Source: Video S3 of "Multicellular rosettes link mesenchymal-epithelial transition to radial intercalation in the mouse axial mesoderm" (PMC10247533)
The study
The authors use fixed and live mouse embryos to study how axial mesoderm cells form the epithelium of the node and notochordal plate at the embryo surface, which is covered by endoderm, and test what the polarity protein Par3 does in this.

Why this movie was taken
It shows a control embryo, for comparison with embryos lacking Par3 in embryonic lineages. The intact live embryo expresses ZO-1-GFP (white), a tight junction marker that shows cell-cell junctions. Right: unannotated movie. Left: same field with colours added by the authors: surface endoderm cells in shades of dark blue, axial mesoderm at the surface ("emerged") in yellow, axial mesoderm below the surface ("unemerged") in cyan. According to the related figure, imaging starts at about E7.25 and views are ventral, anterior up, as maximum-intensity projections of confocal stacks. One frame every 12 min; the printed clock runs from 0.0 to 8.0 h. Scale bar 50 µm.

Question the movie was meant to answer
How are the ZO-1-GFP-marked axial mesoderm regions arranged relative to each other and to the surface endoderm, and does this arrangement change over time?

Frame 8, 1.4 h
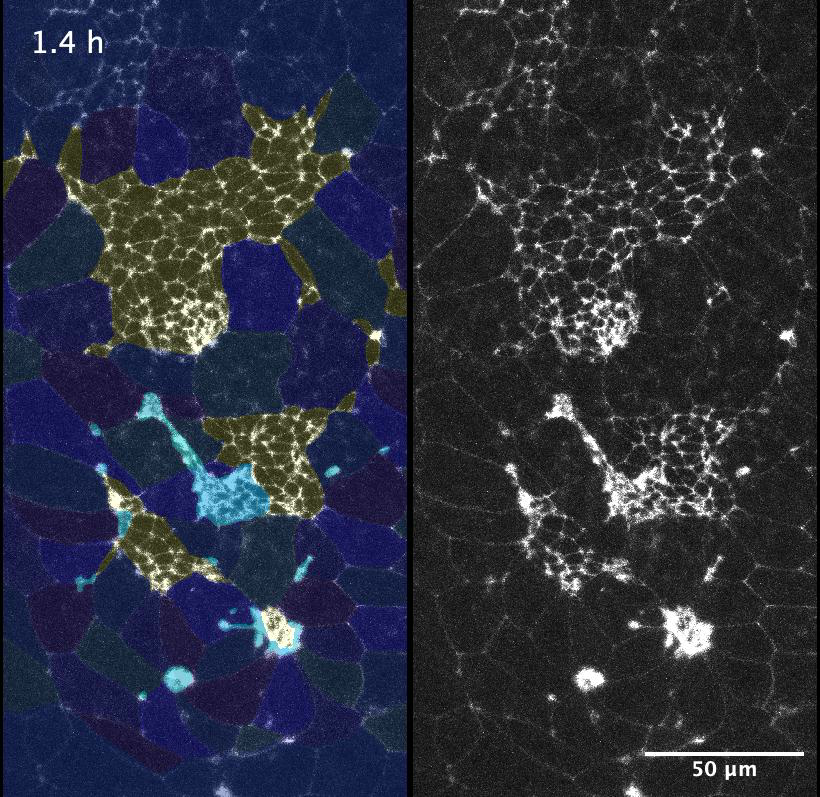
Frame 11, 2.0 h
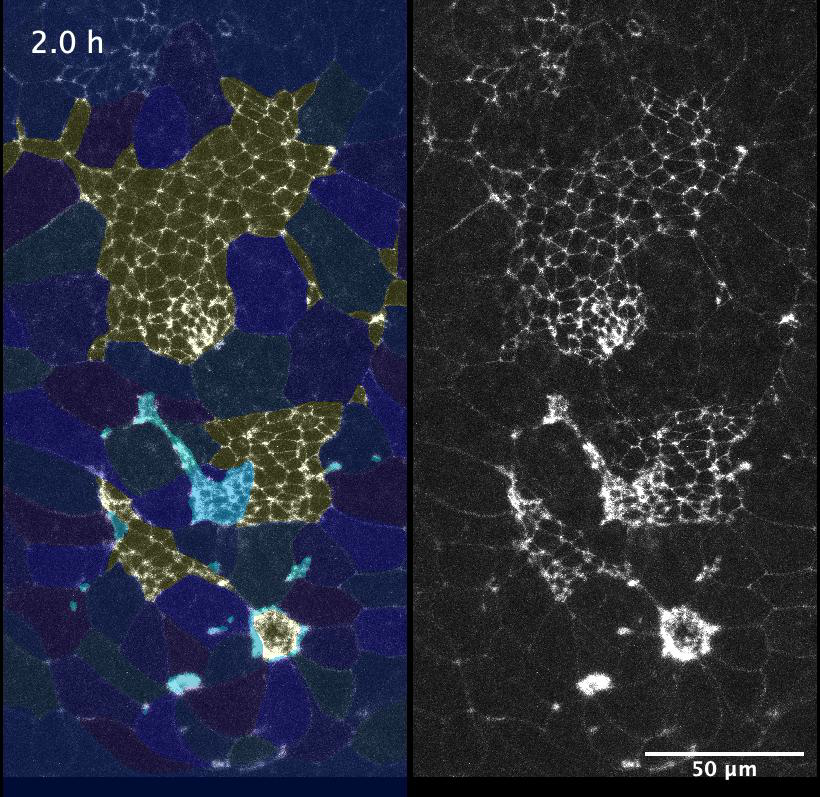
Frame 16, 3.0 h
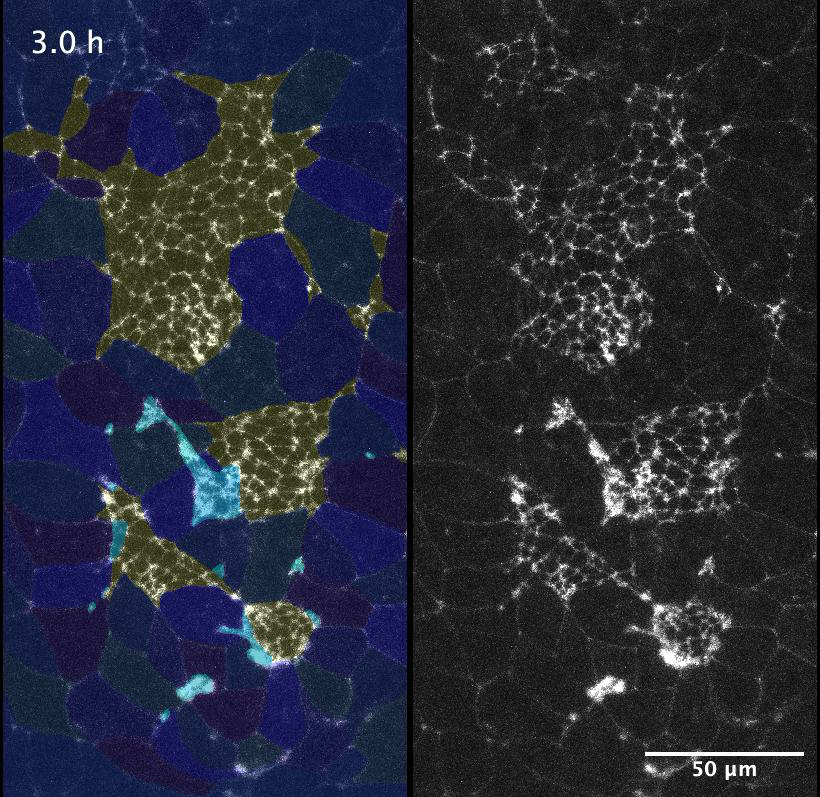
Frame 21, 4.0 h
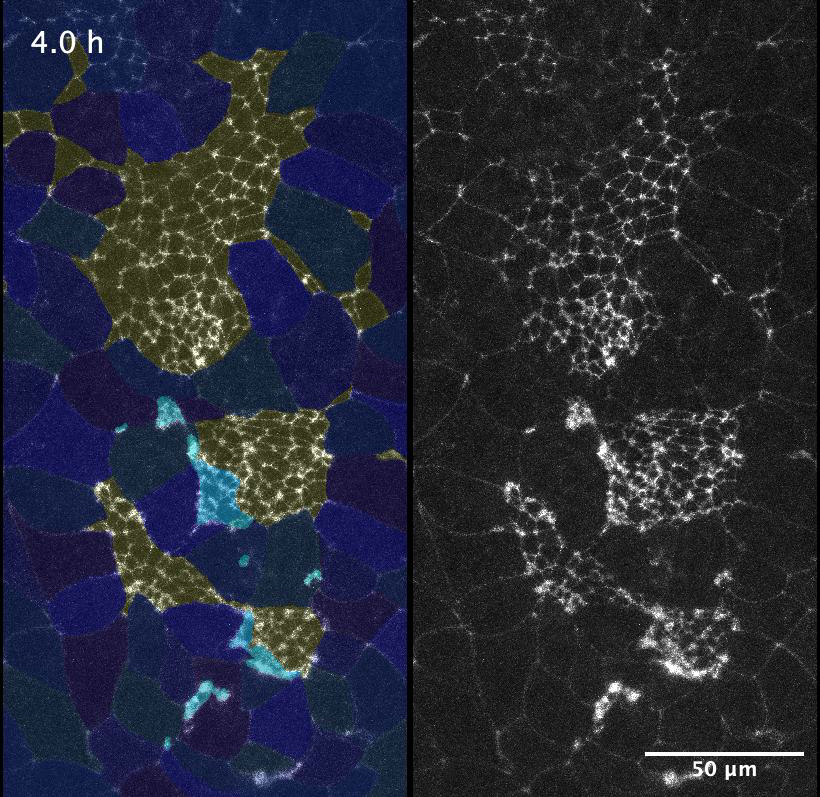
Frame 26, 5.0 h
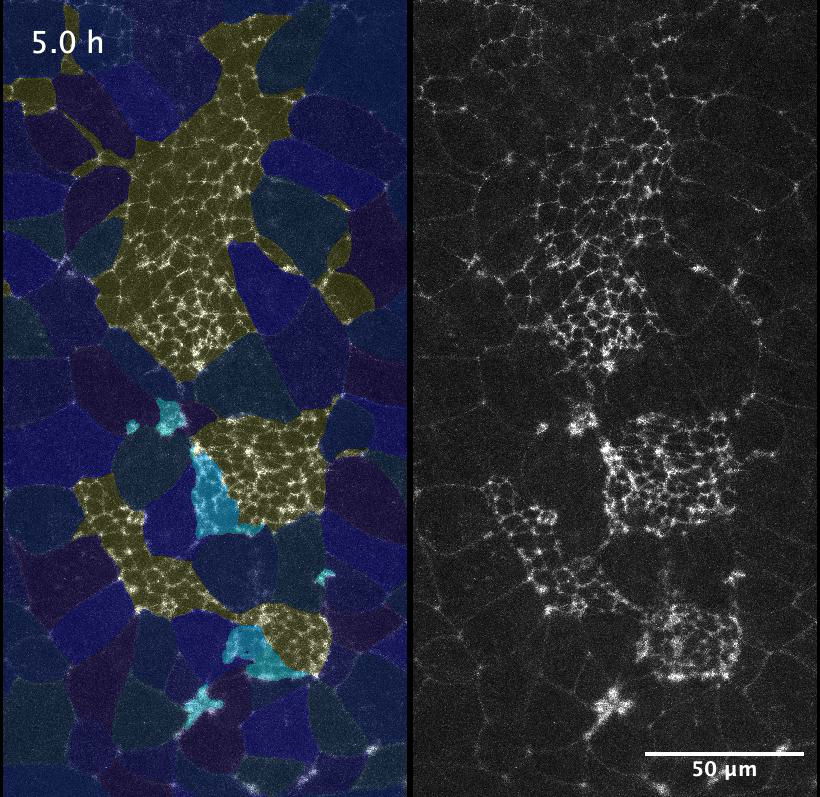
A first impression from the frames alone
Apices open into rings beneath the endoderm before being annotated as exposed. The frames show dense ZO-1 in the central cluster resolving into separate rings (about 2-4 h) while the authors still annotate it as unemerged. The far-posterior flank does the same at about 4-5.6 h, and its buried area even grows. Apical expansion and exposure therefore look like separable steps. Endoderm release, rather than polarization or apical size, may be rate-limiting (inference). Depth is flattened in the projection, so burial rests on the annotation.

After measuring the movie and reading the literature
Hidden cell sheets open before they surface
In one mouse embryo, two bright patches of cell junctions, both marked by the authors as still covered by the surface layer, loosened into an open mesh before most of each patch was marked as exposed; the source paper already describes this and pictures one of the two patches as a buried tunnel.

Mouse axial mesoderm cells turn epithelial beneath the endoderm and then take a place at the surface. The first reader saw buried ZO-1 clumps open into rings while annotated as covered, and proposed that opening and exposure are separable, with endoderm release limiting. Two tests that this needs cannot be run: depth of each cell, and manipulation of the covering endoderm.

Opening is seen in 2 of 2 patches of one embryo. The dark share of the annotated buried area rises from 0.36 to 0.59 in the central flank, with little change in area, and from 0.35 to 0.59 in the posterior flank, whose buried area grows from 103 to 243 um2. Both level off at about 4.2-4.4 h. Bleaching is not the main cause: centrally, the exposed neighbour keeps its brightness over 2-5 h while the buried flank loses half, and dimmed, noisy copies of early frames look less open (central flank only). Between 5.0 and 6.0 h most of each patch is recoloured as exposed, 78% and 58%.

Several results go against the stronger wording. Small rings are visible centrally before 1 h. Ring number and size do not rise, and the posterior flank has few closed rings. A second hole count failed its control. Only 49% of the central area keeps its label from 2 to 4 h, so different cells may be compared. Early saturation may hide gaps, and the exposed sheet itself becomes denser. A wall tilting towards the viewer would look the same.

The source paper already contains the finding. Its text describes expanded subsurface sheets and lumens formed before surface integration. Figure 2D shows wide buried apices, Figure 3 covered lumens, and Figure 6D the ZO-1 centre opening into a ring. Figure S6E is, matched by eye, this same central flank, marked subsurface, opening and then surfacing 'through a subsurface tunnel' (compare). One covered cluster in Movie S2 also becomes a mesh.

The order, opening before annotated exposure, is supported and ordinary. The rate-limiting claim is untested. In Par3 mutants, with poor apical expansion, 8 of 24 buried clusters emerge against 13 of 15 in controls, which leans against it. What remains unprinted is a live, per-cell measurement of apical area before exposure, which the z-stacks could give.

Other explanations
(1) Bleaching or saturation: about 5% as main cause. Overall signal falls and early pixels saturate, but the central neighbour does not dim over 2-5 h and degraded early frames do not reproduce the change; the degradation test covers the central flank only.
(2) The open cells are already at the surface and annotation lags or is coarse: about 10% for most of the patch, higher at its edge. For: straight cyan/yellow borders and abrupt recolouring at 5.6-6.2 h. Against: Fig S6E marks the same flank subsurface over several hours, though it is by the same authors from the same data and is not independent.
(3) A tunnel wall tilts to face the viewer without apical expansion: about 25% as a contributor. Constant central area argues mildly against it; the growing posterior area fits it. Untestable without z-stacks.
(4) Turnover, with dense cells leaving and open cells entering the cyan area: about 25% as a contributor. From frame 11 to 21 only 49% of the central area stays cyan (18% yellow, 33% endoderm). Single cells were not tracked.
(5) Endoderm release is rate-limiting: about 10-15%, untested.

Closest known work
PMC10247533 (source, opened and read): same phenomenon and, in Fig S6E, the same patch. What is left as new is only a crude time course of opening for 2 patches. PMC12274442 (Xenopus apical emergence of multiciliated progenitors; abstract only, not opened): single basal cells inserting into an epithelium under calcium control, not a group opening under cover. The chick lateral plate mesoderm study is known here only through the source paper's Discussion; search did not return it. Searches in checks returned no closer openly licensed paper.

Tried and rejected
Closed-ring counting by watershed: noisy, and its result is against ring growth; it narrows the claim. A slower version gave no output. Threshold hole counting: fails its positive control, discarded. Bleaching and saturation tested and rejected as the main cause. Tissue drift handled by one global shift only; no single-cell tracking was done. S4 and S5 cannot test burial because colours there mark clusters, not depth.

